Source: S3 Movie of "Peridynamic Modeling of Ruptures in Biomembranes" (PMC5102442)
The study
The authors combine confocal imaging of artificial double lipid bilayers with computer simulations of the upper bilayer, to study how such membranes respond to mechanical stress while spreading on a solid support. There are no cells and no genotype.

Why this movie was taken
It is one of three experimental recordings compared with simulations. Multilamellar vesicles of soybean polar lipid extract were placed on a silicon oxide surface, where the lipid spreads spontaneously as a roughly circular patch of two stacked bilayers: a fixed proximal (lower) one on the support and a mobile distal (upper) one. The buffer contains 4 mM calcium. The red signal is the membrane stain TR-DHPE (excited at 594 nm, emission 600-700 nm). Single panel, top view, laser scanning confocal microscope, 40x oil objective. The stated sampling rate is 0.62 Hz; the printed clock runs from 100.080 s to 482.052 s. No scale bar is visible in the first or last frame.

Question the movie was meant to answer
How do the outline, extent and fluorescence pattern of the membrane patch change over time, if at all, and where?

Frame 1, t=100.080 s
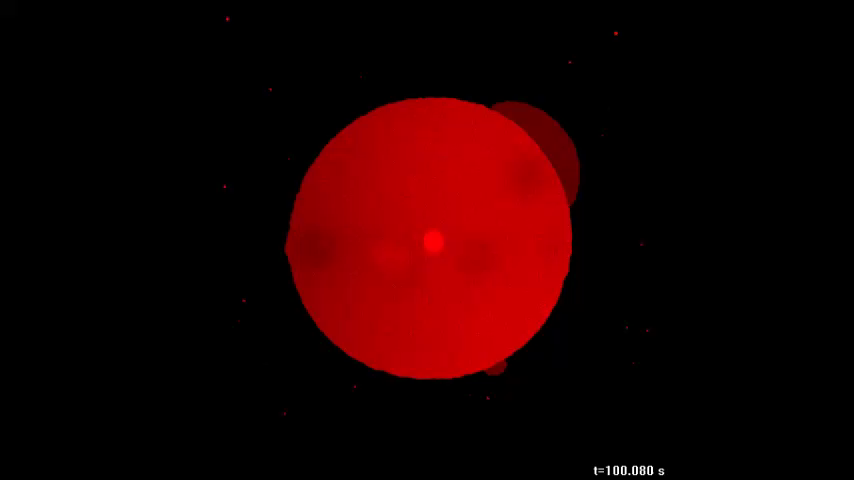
This is a cell-free membrane made of soybean lipids, with two fluid bilayers stacked on silicon oxide and stained throughout by TR-DHPE. Adhesion to the oxide draws lipid out of a multilamellar vesicle, which acts as the reservoir. In similar double-bilayer patches, the two sheets join at the rim, and the distal bilayer slides outward and rolls under to become new proximal bilayer, rather like a tank tread. The proximal sheet is pinned to the support, with calcium helping to bridge lipid and oxide. Adhesion therefore pulls on the mobile distal sheet, and once supply lags, tension can exceed what that sheet withstands and open pores. The experiment probes how it responds to this stress.

The patch is already broad and nearly circular, as expected of fairly even spreading from the bright central spot, probably the remaining vesicle. Its main area is fairly uniform, with no sharp-edged dim opening inside, so I see no clear interior rupture of the distal bilayer. Two dimmer lobes, one large and one small, protrude beyond the rim. Their lower stain signal suggests a single bilayer on the support, perhaps where the rim has broken and lipid has spread outward, although neighbouring membrane is also possible. One frame cannot show whether the rim or lobes are advancing.

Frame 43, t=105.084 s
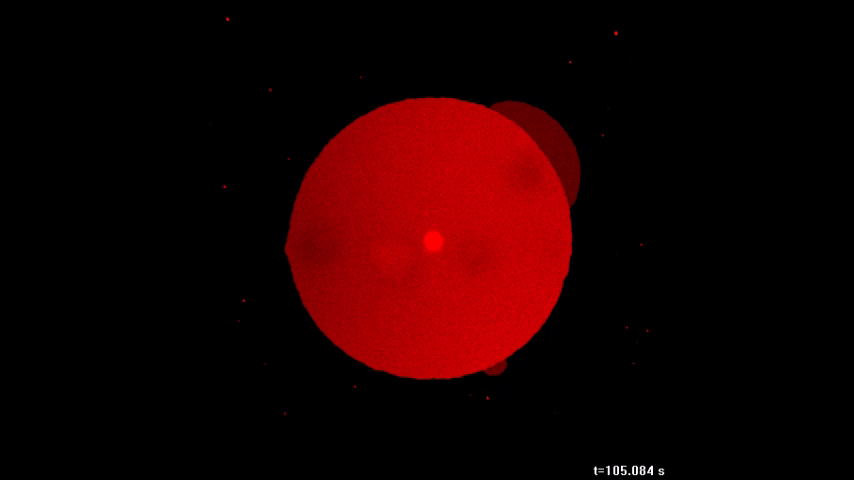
Over these five seconds the double bilayer holds its shape: the rim stays in place and the distal sheet opens no sharp-edged pore. Only the large lobe changes, its area growing by about 1%, too little to see by eye. The finer grain across the patch reflects image compression, not a change in the lipid.

Any tank-tread advance is therefore too slow to detect over this interval. In other spreading lipid patches, the front slows as the membrane grows, because adhesion must drag lipid across an ever longer path from the reservoir. This large patch is probably in that slow phase, or has stalled, with adhesion nearly balanced by membrane tension and drag. The distal sheet may be under tension, but it remains below the level needed for visible rupture.

The lobes' near-stillness argues against a rapid, ongoing spill of lipid through a broken rim. The large lobe's slight growth while the rim stands still fits single bilayer creeping slowly onto bare oxide; the small lobe gives no such sign and could be older single bilayer or adjacent membrane.

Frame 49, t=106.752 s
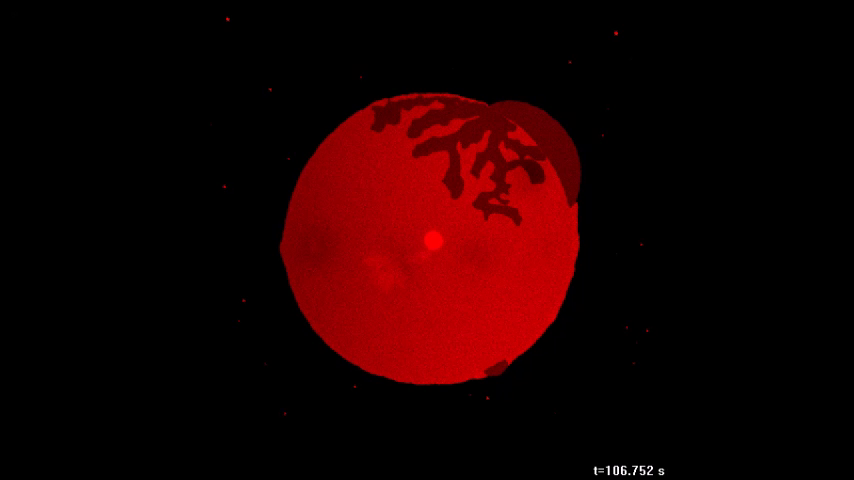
The distal bilayer has ruptured abruptly: it is intact at 105.918 s and torn by branched pores one frame later. The branches converge where the large lobe's upper end meets the rim, so the tear probably began there and ran inward, though its start is unresolved. The pores match the lobes' TR-DHPE signal, as expected if both expose a single proximal bilayer.

In other calcium-containing double bilayers, such fractal pores form where the distal sheet is pinned to the proximal one: tension opens weakly held paths between pins in an avalanche. That probably explains the fingers here.

Around most of the patch the rim has also moved outward, suggesting that lipid retracting from the pores feeds tank-tread spreading. The rim has not advanced into the large lobe, perhaps because that oxide is already covered. The earlier stillness now looks less like balance and more like a pinned, stressed sheet near failure.

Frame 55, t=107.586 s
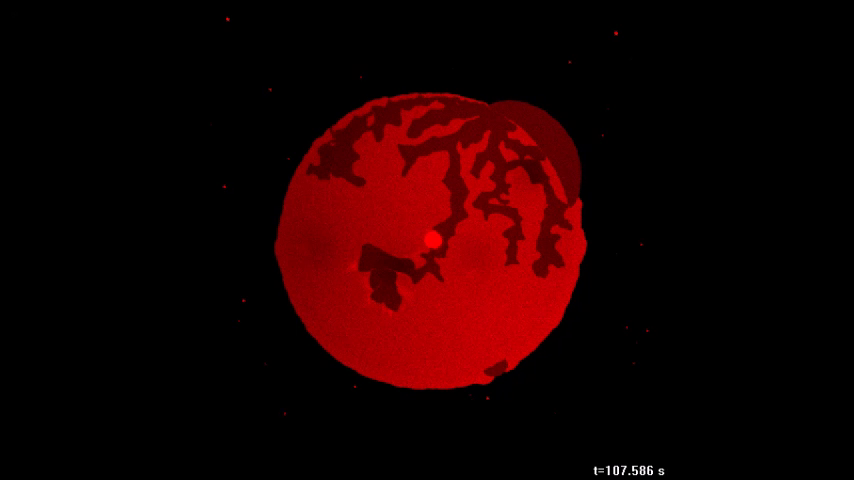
The distal bilayer keeps tearing, and almost all the new opening is at the tips of existing branches. One finger runs past the central vesicle and opens into a broad pore over the hazy, brighter patch; others extend along the rim and down the side below the large lobe. Older pore edges barely move, which favours pinning over free retraction: released lipid seems to move only where local anchors give way, so tension concentrates at the tips. The broad pore may mark weaker pinning, and the bright fringes beside it could be displaced excess lipid.

The rim advances where intact distal sheet still backs it, but hardly moves along the top, where pores leave only a narrow strip behind it. This supports pore lipid feeding the tank-tread, with the pores probably cutting off supply there. The rim also advances on either side of the small lobe but not over it, consistent with that oxide already being covered by a single bilayer.

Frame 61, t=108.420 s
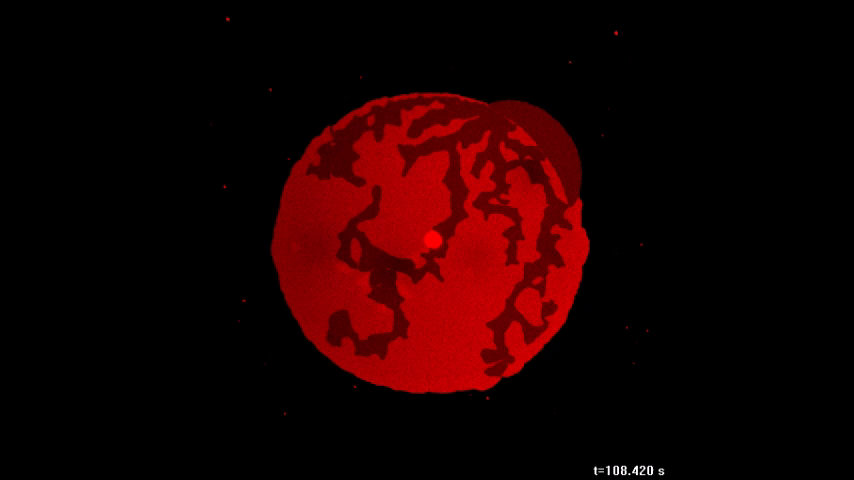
The distal bilayer tears on, but only a few tips carry the avalanche. One front extends the broad pore beyond the vesicle: one arm runs up and stops just short of an older finger, and another runs down and hooks outward. A second front follows the side below the large lobe and reaches the small lobe, with a thin strand of distal sheet still between them for much of their border. The older upper pores and the short finger between the fronts barely change, probably because nearby opening has already relaxed their tension.

New branches loop around islands of distal bilayer, which stay put though cut off, direct support for pinning. The bright fringes beside the broad pore have mostly faded, so they were probably displaced lipid that has since redistributed.

The rim gains ground along both flanks and the bottom, again fed most likely by pore lipid, and nearly closes outside the small lobe. The top rim stays still behind its isolated strip.

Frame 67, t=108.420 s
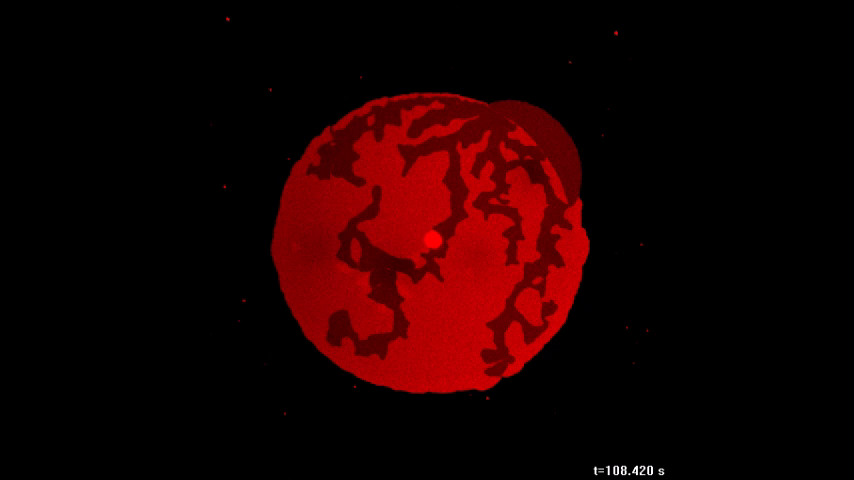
The distal bilayer shows no new behaviour here, because both frames carry the same printed clock, 108.420 s, and every pore edge, island and stretch of rim matches. This is almost certainly one recorded moment shown twice, so no membrane time has passed. The stillness therefore cannot be read as the avalanche stopping, as tension running out, or as further evidence that the islands are pinned. Whether the leading tips beyond the vesicle and beside the small lobe are still tearing, and whether the rim is still taking up pore lipid, has to be judged from the next frame with a later clock.

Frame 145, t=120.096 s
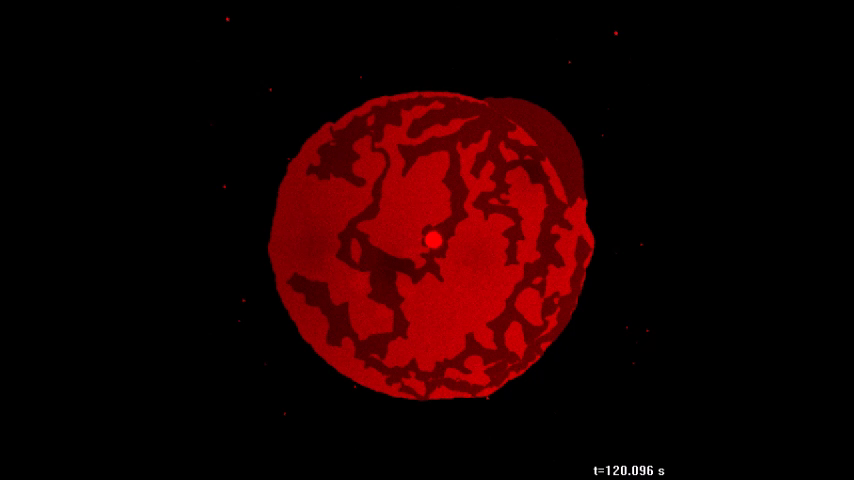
The distal bilayer fails in two bursts with a pause between them. By 110.922 s the first avalanche has run out: the lower pore has joined the tear beside the small lobe, the outward hook has lengthened, and a narrow channel links the pore beyond the vesicle to the older upper pores. The distal sheet has lost about 19% of its area while the patch covers about 18% more oxide, nearly equal amounts of bilayer, so pore lipid supplied almost all the spreading and the vesicle little. The network then holds almost still until 117.594 s, apart from a small gap that opens in one step beside the vesicle near 116 s, so fluid lipid under residual tension is probably held by pins.

By 118.428 s a second rupture breaks the rim strip between the two lobes, and by 119.262 s it has run both ways, past the small lobe along the bottom and up toward the large lobe. Distal sheet has gone from much of the rim there, leaving islands and thin strands, and single bilayer now reaches the outer edge. A slowly yielding pin or a break at the strained rim could have triggered it. This broken rim supports the idea that the lobes formed similarly. The large lobe's outer edge has also crept outward slightly, as slowly spreading single bilayer would.

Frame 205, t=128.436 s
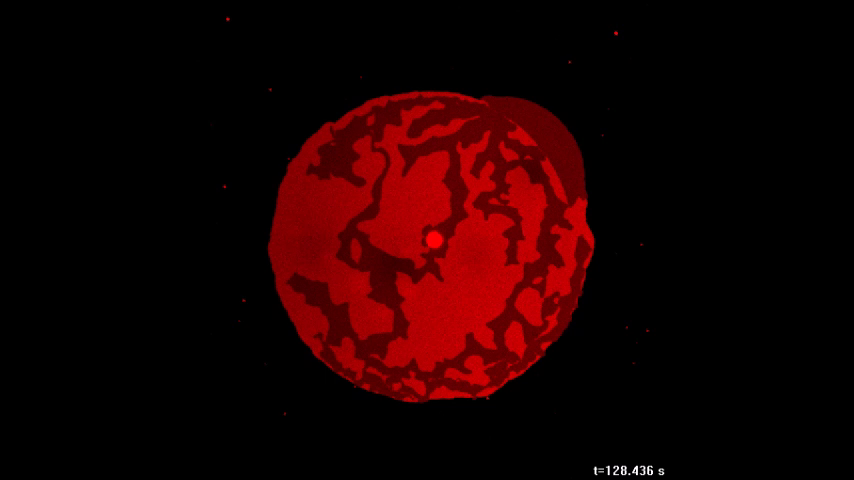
The distal bilayer waits, then fails again in a third burst. From 119.262 s to 127.602 s its pore edges and islands hold almost still, but by 128.436 s the rim strip just beyond the earlier lower-flank tear has broken up. The damage extends along the rim toward the side away from the large lobe, leaving small scraps of distal sheet where an intact band had been, while the interior pores scarcely change.

Starting beside the last break suggests that each rupture loads the neighbouring rim, until pins there yield. Once the rim is open, adhesion can draw lipid directly onto bare oxide as single bilayer, which probably keeps pulling on the strip alongside. A separate weak spot in that strip could also have given way; the start within it is unresolved.

The rim steps outward just where the strip broke, mostly at single-bilayer signal, and the oxide gained roughly matches the net distal area lost. Torn lipid therefore seems to spread directly through the broken rim. The large lobe's edge also creeps out a little further, which favours broken-rim spreading there too.

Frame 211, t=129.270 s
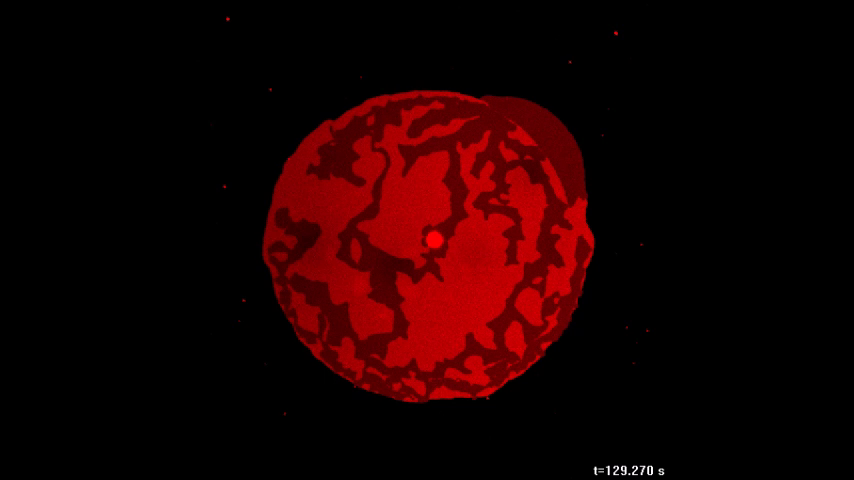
The third burst is still running: the distal bilayer has torn on along the rim through about another sixth of the circumference in one 0.83 s interval, on the flank opposite the large lobe. The new tear continues the direction of the last break and ends in a branched pore inside the rim, with small islands left behind. This strengthens the idea that each failure loads the membrane beside it, although the exact path between frames is unresolved.

The older interior finger beside the tear has barely lengthened, and a thin strand of distal sheet still separates much of it from the new opening. An old tip is therefore not always the weakest point; pinning and rim tension probably choose the path.

The rim bulges outward beside and above the new pore, where a band of distal sheet still backs it, but gains little along the shredded stretch below. This again fits pore lipid feeding the tank-tread only where the rim is intact. The side toward the lobes, already heavily torn, is unchanged.

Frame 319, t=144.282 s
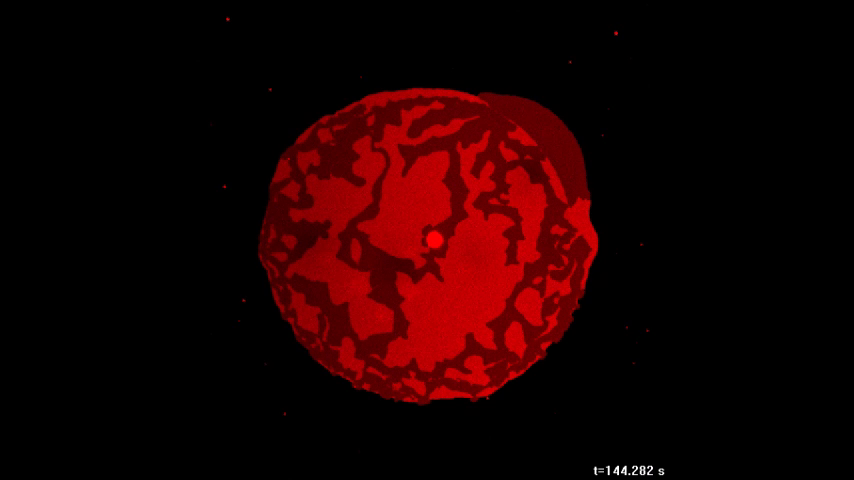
The distal bilayer finishes its third burst, then fails in smaller ones separated by rests. By 131.772 s the tear has swept up the flank opposite the large lobe and joined the older upper pores, leaving scattered islands. The sheet then holds until 135.942 s; a small piece of rim strip breaks low on that flank by 136.776 s, and by 138.444 s a longer stretch beside it has shredded.

By 144.282 s distal sheet just below the large lobe's lower end has broken into fine scraps, while across the patch an older pore sends a short finger inward. Failures this far apart suggest that tension keeps building and many weak pins sit near threshold, so loading by an adjacent tear is not the whole explanation. The lobe side was therefore not fully relaxed, and old tips can restart.

The large central sheets stay put, probably well pinned. The rim moves mainly in steps beside each tear: the top rim advances while the third burst tears the neighbouring flank, then stops, so its isolated strip can still take up lipid when some is released. Small single-bilayer bumps emerge along the torn lower rim, supporting slow spreading through broken edge.

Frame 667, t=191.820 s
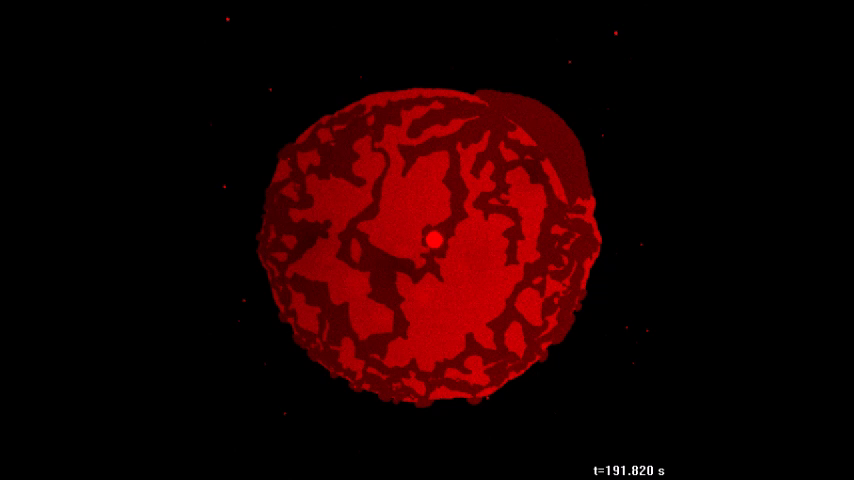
The distal bilayer extends its last tear at once, then largely stops failing while lipid leaks slowly through the broken rim. By 145.116 s, one scan after the sheet below it shredded, the solid wedge at the lower end of the large lobe has opened into a pore, leaving thin strips along the edge. The two breaks adjoin, so this is probably one failure running up the rim, with each step loading the membrane beside it. The rim outside bulges outward in the same step, again fitting release of pore lipid into tank-tread spreading.

Over the next 46 s the large sheets keep their outlines, and only small scraps near this tear visibly rearrange. Tension has probably fallen below what the remaining pins withstand, partly because so little intact rim is left to pull on them.

Spreading now occurs mainly as single bilayer and slows during the rest: rounded bumps enlarge along the lower rim, and new ones emerge on the flank opposite the large lobe. Their shape suggests lipid fanning out from separate narrow breaks. The large lobe also creeps outward and slightly along the top, while the top rim beside it barely moves, so its earlier advance was not sustained.

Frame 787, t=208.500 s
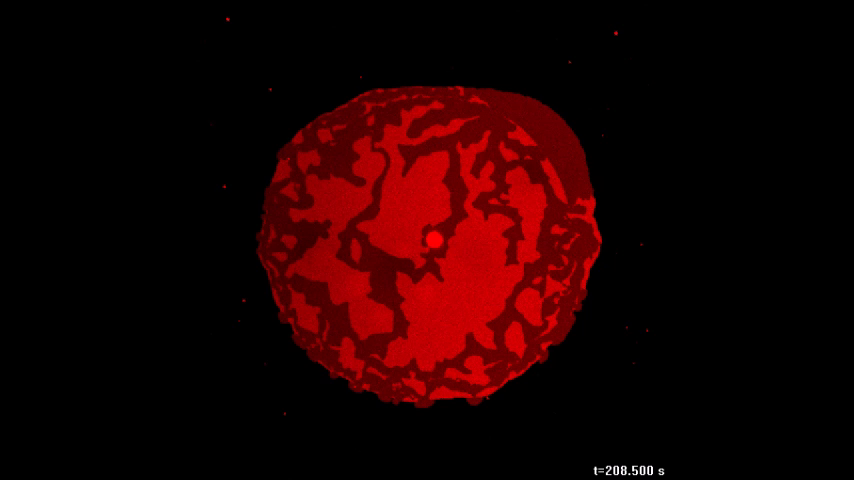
The distal bilayer fails once more, and this time the narrow strip behind the top rim gives way. The strip is intact at 200.994 s. By 201.828 s it has broken beside the large lobe and across the top, and by 202.662 s the tear has run on round the upper flank, leaving a thin, broken line of scraps; it then holds. My suggestion that tension had fallen below what the remaining pins withstand was wrong for this strip.

Pores had largely cut the strip off from the interior sheets, so adhesion probably kept pulling on its rim with little lipid to supply it, until a slowly yielding pin or weak spot let go. The rim moves outward in the same two scans, most clearly at the upper shoulder, and the notch beside the large lobe nearly disappears. The oxide covered roughly equals the distal area lost, so released lipid again seems to feed spreading, though whether by a last tank-tread advance or as single bilayer is unresolved.

The large interior sheets keep their outlines, so the failure stayed local. The single-bilayer bumps on the lower rim barely grow.

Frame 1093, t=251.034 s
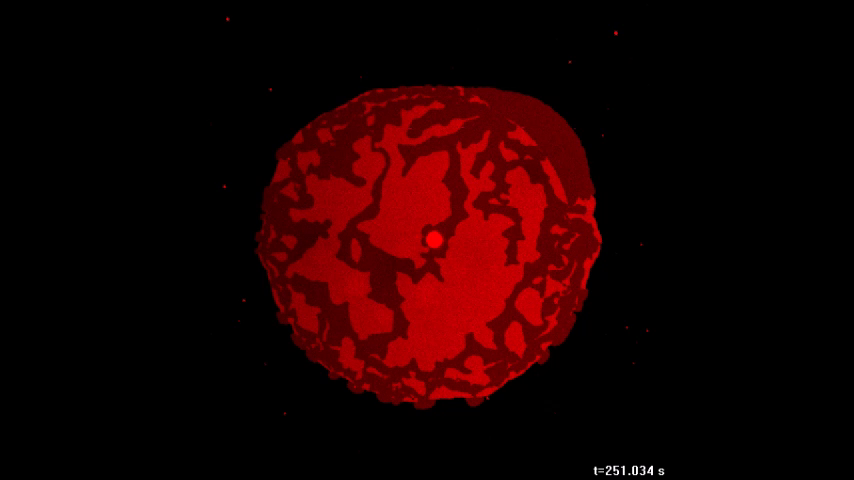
The distal bilayer is at rest: over 42 s its large sheets, islands and pore edges keep their outlines, even the finely branched tips and the gap around the central vesicle. A fluid sheet free to move should retract and round off its jagged edges to shorten them, so their persistence again points to dense pinning on the proximal bilayer. Tension has probably dropped below what these pins withstand, now that little intact rim remains to pull, although a slightly longer pause before the top strip tore also ended in sudden failure.

Slow leakage is the only visible activity. Single bilayer swells in the bumps along the lower rim and the flank opposite the large lobe, and tiny new bumps appear to roughen the top rim where the strip shredded. That suggests adhesion now draws lipid through breaks there too, rather than by tank-tread advance. The large lobe advances about as far as the bumps do. Together they add about 0.7% to the covered area at a steady pace, and distal area falls by a similar amount, too thinly spread to see at any one edge. The leak is therefore probably fed by the distal sheets themselves.

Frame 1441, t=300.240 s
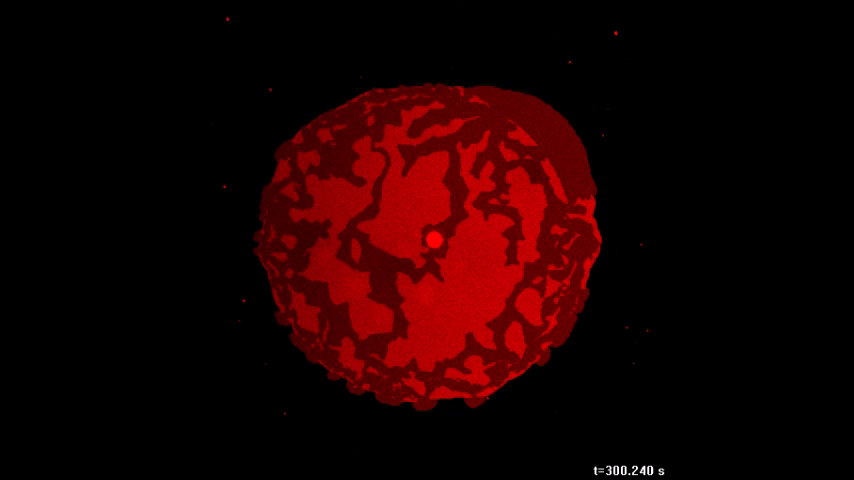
The distal bilayer rests for most of this interval, then gives way locally. On the flank opposite the large lobe, an interior sheet holds its outline until 286.062 s. A small pore has opened just inside its outer corner by 286.896 s, and by 287.730 s that corner has torn back, leaving a compact island and a thin curved spur; both then stay as they are. The tear thus takes about two scans, after some 84 s without one. The large sheets elsewhere keep their outlines, so a pin or two probably yielded slowly without setting off an avalanche, most likely because little tension is left to spread the failure.

A bright TR-DHPE speck moves about the same sheet before and after the tear, keeps nearer its lower edge than the failing corner, slips off that edge and is gone by 300.240 s. It may be a small vesicle or lipid clump, but nothing shows that it caused the tear.

Single bilayer still creeps through the broken rim at the bumps, the roughening top and the large lobe alike. In the roughly 12 s after the tear the patch spreads about 60% faster than before it, so even an interior tear probably releases lipid that reaches the rim.

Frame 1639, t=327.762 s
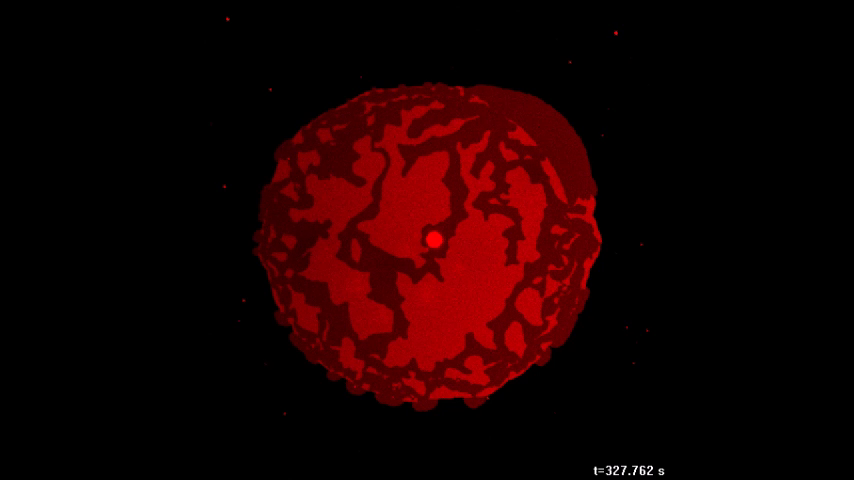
The distal bilayer is at rest again: for 27 s its large sheets, islands and interior pore edges keep their outlines, with no new tear. The corner that broke back on the flank opposite the large lobe has gone no further, which supports the view that only a pin or two yielded there, with too little tension left to overload the next. The torn sheet keeps a pointed tip and a thin curved spur beside the small island instead of rounding up, so this new edge is probably pinned too. An earlier rest of about 84 s still ended in failure, so this one does not show that rupture is over.

The pores show no sign of resealing, and the gap around the central vesicle does not fill. Any lipid left in that reservoir is therefore not visibly rebuilding the distal sheet, perhaps because the gap separates them.

Single bilayer keeps leaking outward at close to the pace it had before the corner tore, adding about 0.35% to the covered area. The steps are too small to see bump by bump, but adhesion has not stopped pulling lipid through the broken rim.

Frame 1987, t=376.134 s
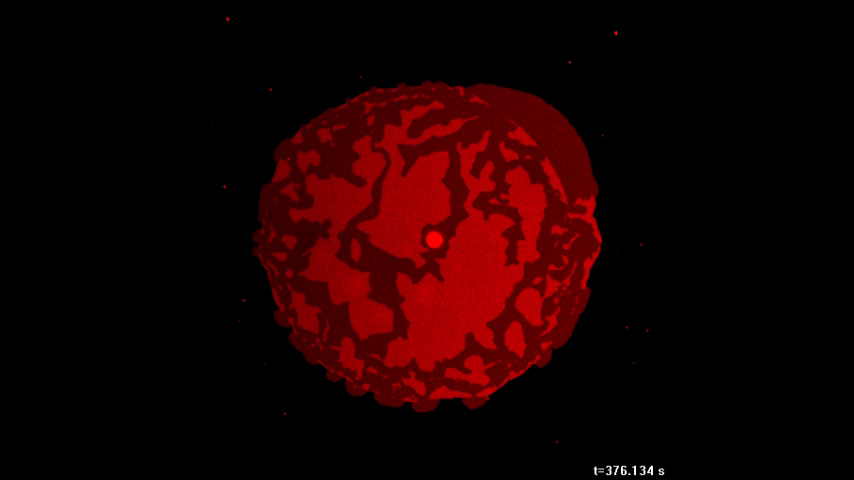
The distal bilayer stays arrested: over these 48 s its large sheets and islands, and the gap around the central vesicle, keep their outlines, with no new tear and no resealing. The rest since the corner failure has now lasted about 88 s, slightly longer than the 84 s that preceded that failure, so quiet alone still cannot show that rupture is finished. Narrow necks and pointed corners survive even though line tension at a pore edge should round them off, which again fits dense pinning, with the remaining tension too low to free more pins quickly.

Single bilayer still creeps out at the rim, slowly and steadily: bumps on the lower rim and on the flank opposite the large lobe swell slightly, the top rim grows a little rougher, and the large lobe moves out about as far. The covered area gains about 0.7%, a pace little changed since the previous rest. Adhesion therefore probably still draws lipid through the broken rim, too slowly to deform the pinned interior sheets visibly.

